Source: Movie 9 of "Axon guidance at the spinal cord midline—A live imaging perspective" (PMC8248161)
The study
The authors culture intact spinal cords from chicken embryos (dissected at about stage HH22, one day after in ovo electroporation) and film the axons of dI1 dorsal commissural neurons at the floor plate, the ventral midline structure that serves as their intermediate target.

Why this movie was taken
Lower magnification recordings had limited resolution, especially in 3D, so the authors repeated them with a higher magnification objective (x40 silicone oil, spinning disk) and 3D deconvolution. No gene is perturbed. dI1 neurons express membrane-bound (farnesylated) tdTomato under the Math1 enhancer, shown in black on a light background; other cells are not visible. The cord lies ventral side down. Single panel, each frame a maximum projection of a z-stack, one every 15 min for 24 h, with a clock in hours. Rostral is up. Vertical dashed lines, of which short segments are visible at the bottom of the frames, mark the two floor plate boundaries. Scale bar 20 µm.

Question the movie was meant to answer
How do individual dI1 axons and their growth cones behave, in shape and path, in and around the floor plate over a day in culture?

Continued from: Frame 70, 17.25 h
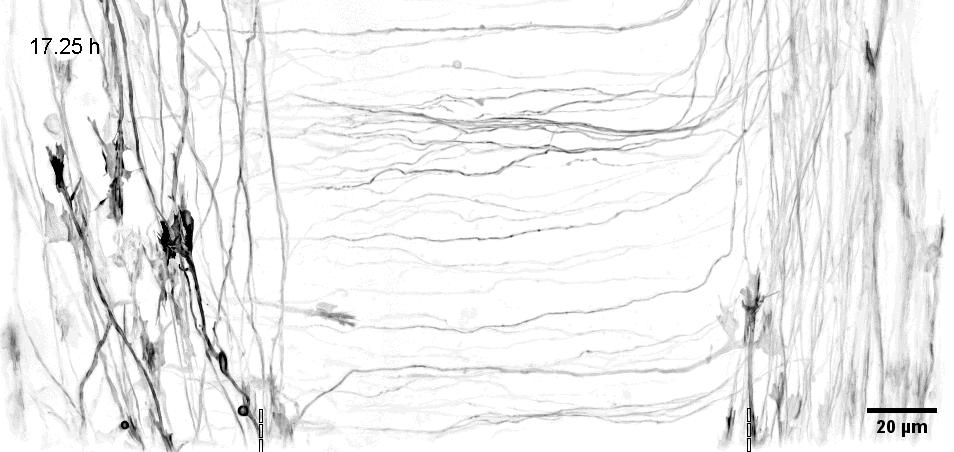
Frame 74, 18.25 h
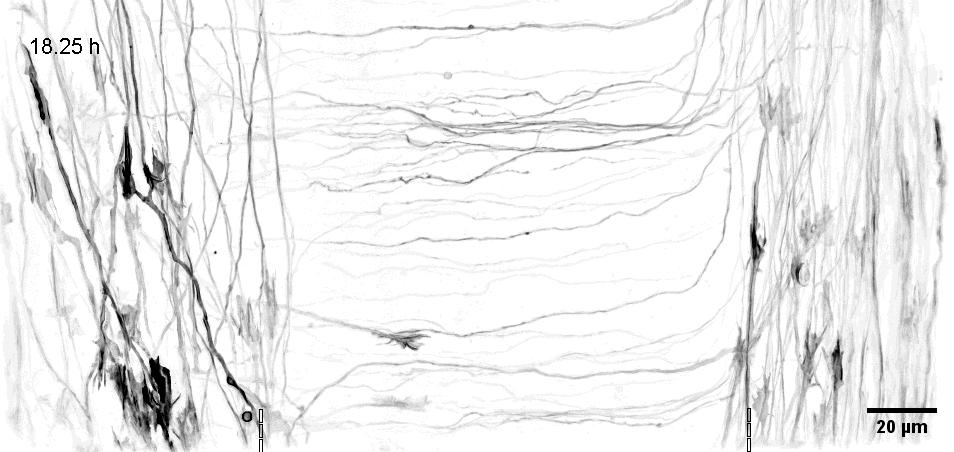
Post-turn axons now grow fast along the exit boundary. The strongly labelled leader climbs about 50 µm, and a second axon follows its shaft at a similar pace, consistent with contact-assisted growth. The lingering pale lamella leaves the exit and probably turns rostrally, climbing about 35 µm.

Inside, the recent entrant gains about 22 µm, its tip alternately compact and splayed. A paler growth cone advances about 20 µm caudal to it.

Lateral to the entry, a growth cone on a hooked shaft extends both rostrally and caudally at 17.75 h, then loses its caudal end and climbs about 18 µm in half an hour, resolving the choice by selective withdrawal. The slower strong climber gains about 25 µm while splitting into two lobes. Strongly labelled newcomers climb into view, then stall and broaden as the dark growth cone descends beside them by about 45 µm.

The swelling I thought was travelling toward the growth cone slips back about 5 µm, so sustained forward transport is unlikely.

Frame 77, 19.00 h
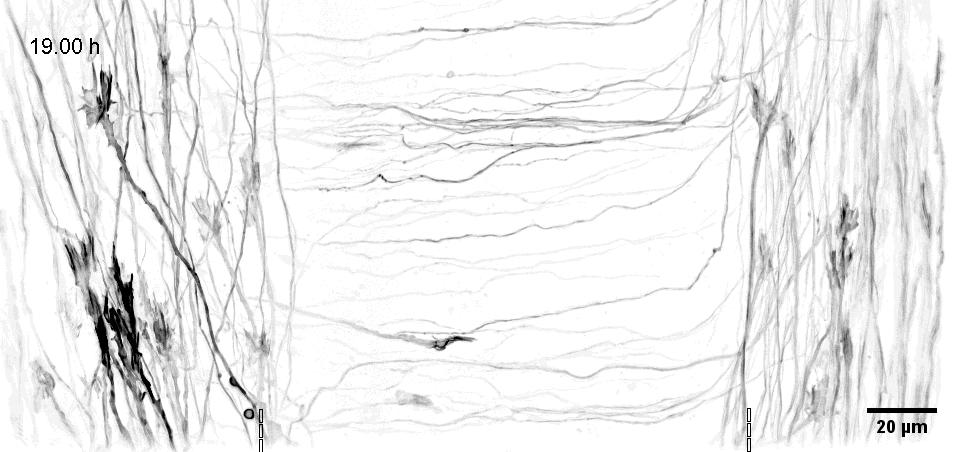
The newcomers lateral to the entry end their stall, so broadening there was a pause. Two strongly labelled growth cones climb roughly 25–30 µm side by side; the lateral one fans out filopodia, while its neighbour stays narrow among the longitudinal axons. The slower strong climber keeps its lateral lobe, absorbs a remaining stub into its shaft by 19.00 h and gains nearly 20 µm. A paler growth cone separates beside it, so I may have counted part of a second axon as its medial lobe.

Nearer the border, two pale growth cones part: one climbs about 35 µm along the floor plate edge, the other goes obliquely outward.

Inside, the recent entrant rounds into a lamella at 18.50 h, then streamlines and makes most of its 14 µm gain in the next 15 min, consistent with protrusion becoming focused at the front. The paler crosser almost stalls.

Beyond the exit, two strongly labelled growth cones climb about 40 µm each. The one along the boundary then forks, probably sampling again even after turning.

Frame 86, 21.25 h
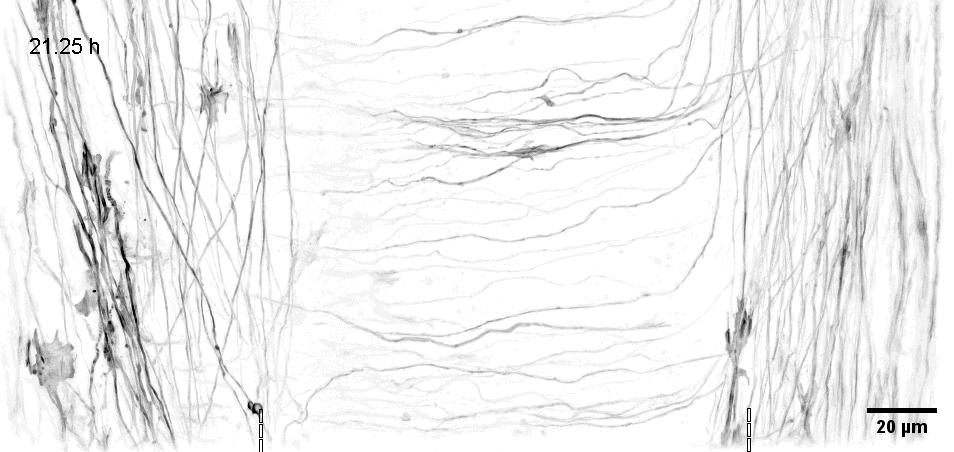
Axons that climbed together lateral to the entry now meet different fates. One strongly labelled newcomer broadens medially at 19.50 h and reaches toward the oblique shaft beside it, but makes no lasting turn. Its probable lateral companions climb on and leave rostrally after 20.50 h. The medial lamella meanwhile shrinks to a hooked, beaded process that persists to 21.25 h, probably a partly withdrawn tip. Recovery from the earlier stall was therefore not lasting for every axon. A follower catches up beside it, a very broad growth cone climbs farther laterally by about 17 µm in 45 min, and a star-shaped one nearer the border hovers.

Inside, the recent entrant barely moves until 19.50 h, widens near 20.00 h, then streamlines, gaining about 55 µm. The paler crosser gains roughly 50 µm by 20.50 h, so its stall was temporary. A third follows the rostral bundle for about 50 µm.

At the exit, a new strongly labelled growth cone climbs nearly 40 µm along the boundary in 45 min, another close behind.

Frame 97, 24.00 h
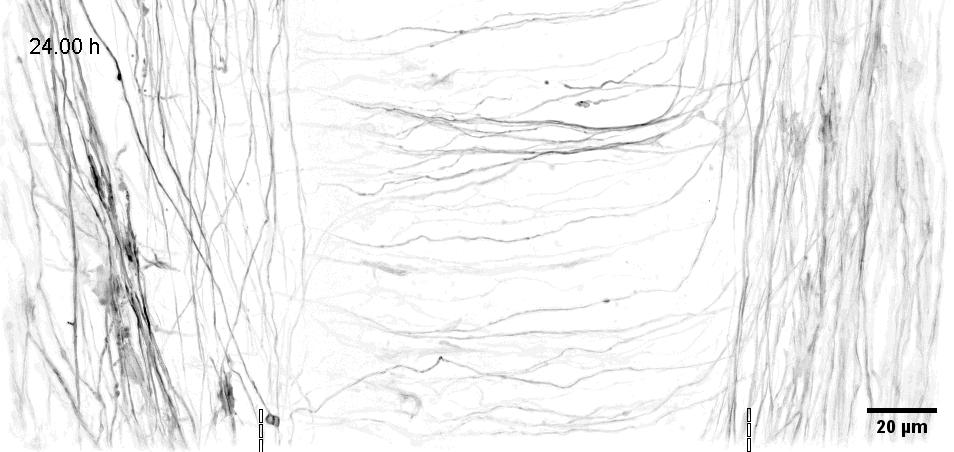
At 24 h the pathway is still active, so the stalls reflect individual axons rather than failing guidance. Lateral to the entry, what I called one very broad growth cone is probably two overlapping ones: its dark part compacts by 21.75 h and climbs about 80 µm in all by 23.00 h, while a paler one seems to follow on its shaft. The star near the border narrows and climbs away. Two new strong climbers gain 40–50 µm after 23.00 h, passing a pale lamella that barely moves all interval. The hooked, beaded tip also persists without recovering.

Inside, a pale axon enters obliquely rostral, gains about 30 µm in 45 min and joins the rostral bundle, perhaps by adhesion. One wavy axon there now ends abruptly near a rounded body, possibly retraction or breakage.

Beyond the exit, the boundary leader climbs about 75 µm by 23.00 h. Farther lateral, a strong growth cone climbs about 80 µm and catches a paler neighbour. Axons thus share a rostral bias but not a pace, shape or exact route.

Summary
DI1 axons reach the floor plate, cross it and turn rostrally, each at its own pace. In other work, netrin-1, Shh and adhesion draw them in, Slit-Robo signalling helps expel them, and Wnt and Shh gradients turn them; none of these was tested here. At 0 h, axons occupied every stage from entry to post-turn growth. Splayed growth cones often streamlined on entering, then advanced at very different rates: the initially forked axon averaged about 10 µm/h until 7.50 h, a tandem leader about 33 µm/h from 6.75 to 9.75 h. Most paused, flattened or fanned out at the exit before extending rostrally. One tandem follower did this over 11.75–13.00 h, as its leader had, whereas another axon curved without an obvious stall by 8.00 h. A persistent rostral tract built up beyond the exit. The entry side also filled with mainly rostral axons, alongside some caudal growers. No growth cone was seen crossing in the opposite direction, so many of these axons are probably uncrossed, though the origins of most are out of view. Entry and turning continued late in the movie, while a few axons stalled or possibly broke.

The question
The movie answers this clearly for shape and path, partly for how individuals choose. Inside the floor plate, growth cones mostly look slender and aligned with crossing (0.00, 6.75 h), but may fork, widen and streamline again (9.75–10.75 h). At the borders they become broad or star-shaped (12.25 h), probe several directions and usually extend rostrally at the exit. The slender look is partly the viewpoint: other recordings from this study show crossing growth cones broad dorsoventrally and reorienting to the long axis at exit. Paths vary: one axon exits obliquely (2.50 h), another enters late after a right-angled turn (11.00–11.75 h), and one bends before the drawn exit boundary (17.25 h). Overlap, out-of-view origins and 15 min sampling limit individual tracing. The maximum projection hides depth, and cues were not measured.

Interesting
1. Entry-side rostral axons, dense by 24.00 h, probably include ipsilaterally projecting dI1 neurons, known in chick [PMC2704203]. One lateral-growing shaft starts about 20–25 µm from the border and turns rostral (5.00–8.00 h), and the hooked axon comes from the lateral side and turns without crossing (9.75 h). An unperturbed companion recording (Movie 4) shows the same one-way crossing and entry-side tract. I am fairly confident that some are uncrossed, although in that earlier work such axons ran in the lateral funiculus. Wider-field tracing after unilateral, sparse labelling, with Lhx2 and Lhx9 levels to separate the subtypes, would test this.

2. Some axons travel along the entry border before a late entry (10.75–11.75 h), while others abandon probing (15.00 h). Entry may require local permission or a matured response, or the two outcomes may reflect commissural and ipsilateral subtypes. The behaviour is clear; the mechanism is a guess. Tracking neuronal age and subtype while perturbing netrin-1 or adhesion molecules locally would help separate these explanations.

3. Two shafts stay parted around a swollen growth cone and remain so after it leaves (6.75–12.25 h). This could reflect mechanical displacement, or an unlabelled structure filling the gap. Floor plate basal processes divide into pillars along the axon path [PMC7775108], and a companion recording (Movie 23) shows a growth cone forking around one, so these are good candidates for both gap and forks. The gap is certain; its cause is not. Labelling floor plate membranes, examining unprojected stacks and ablating occupants would distinguish these.

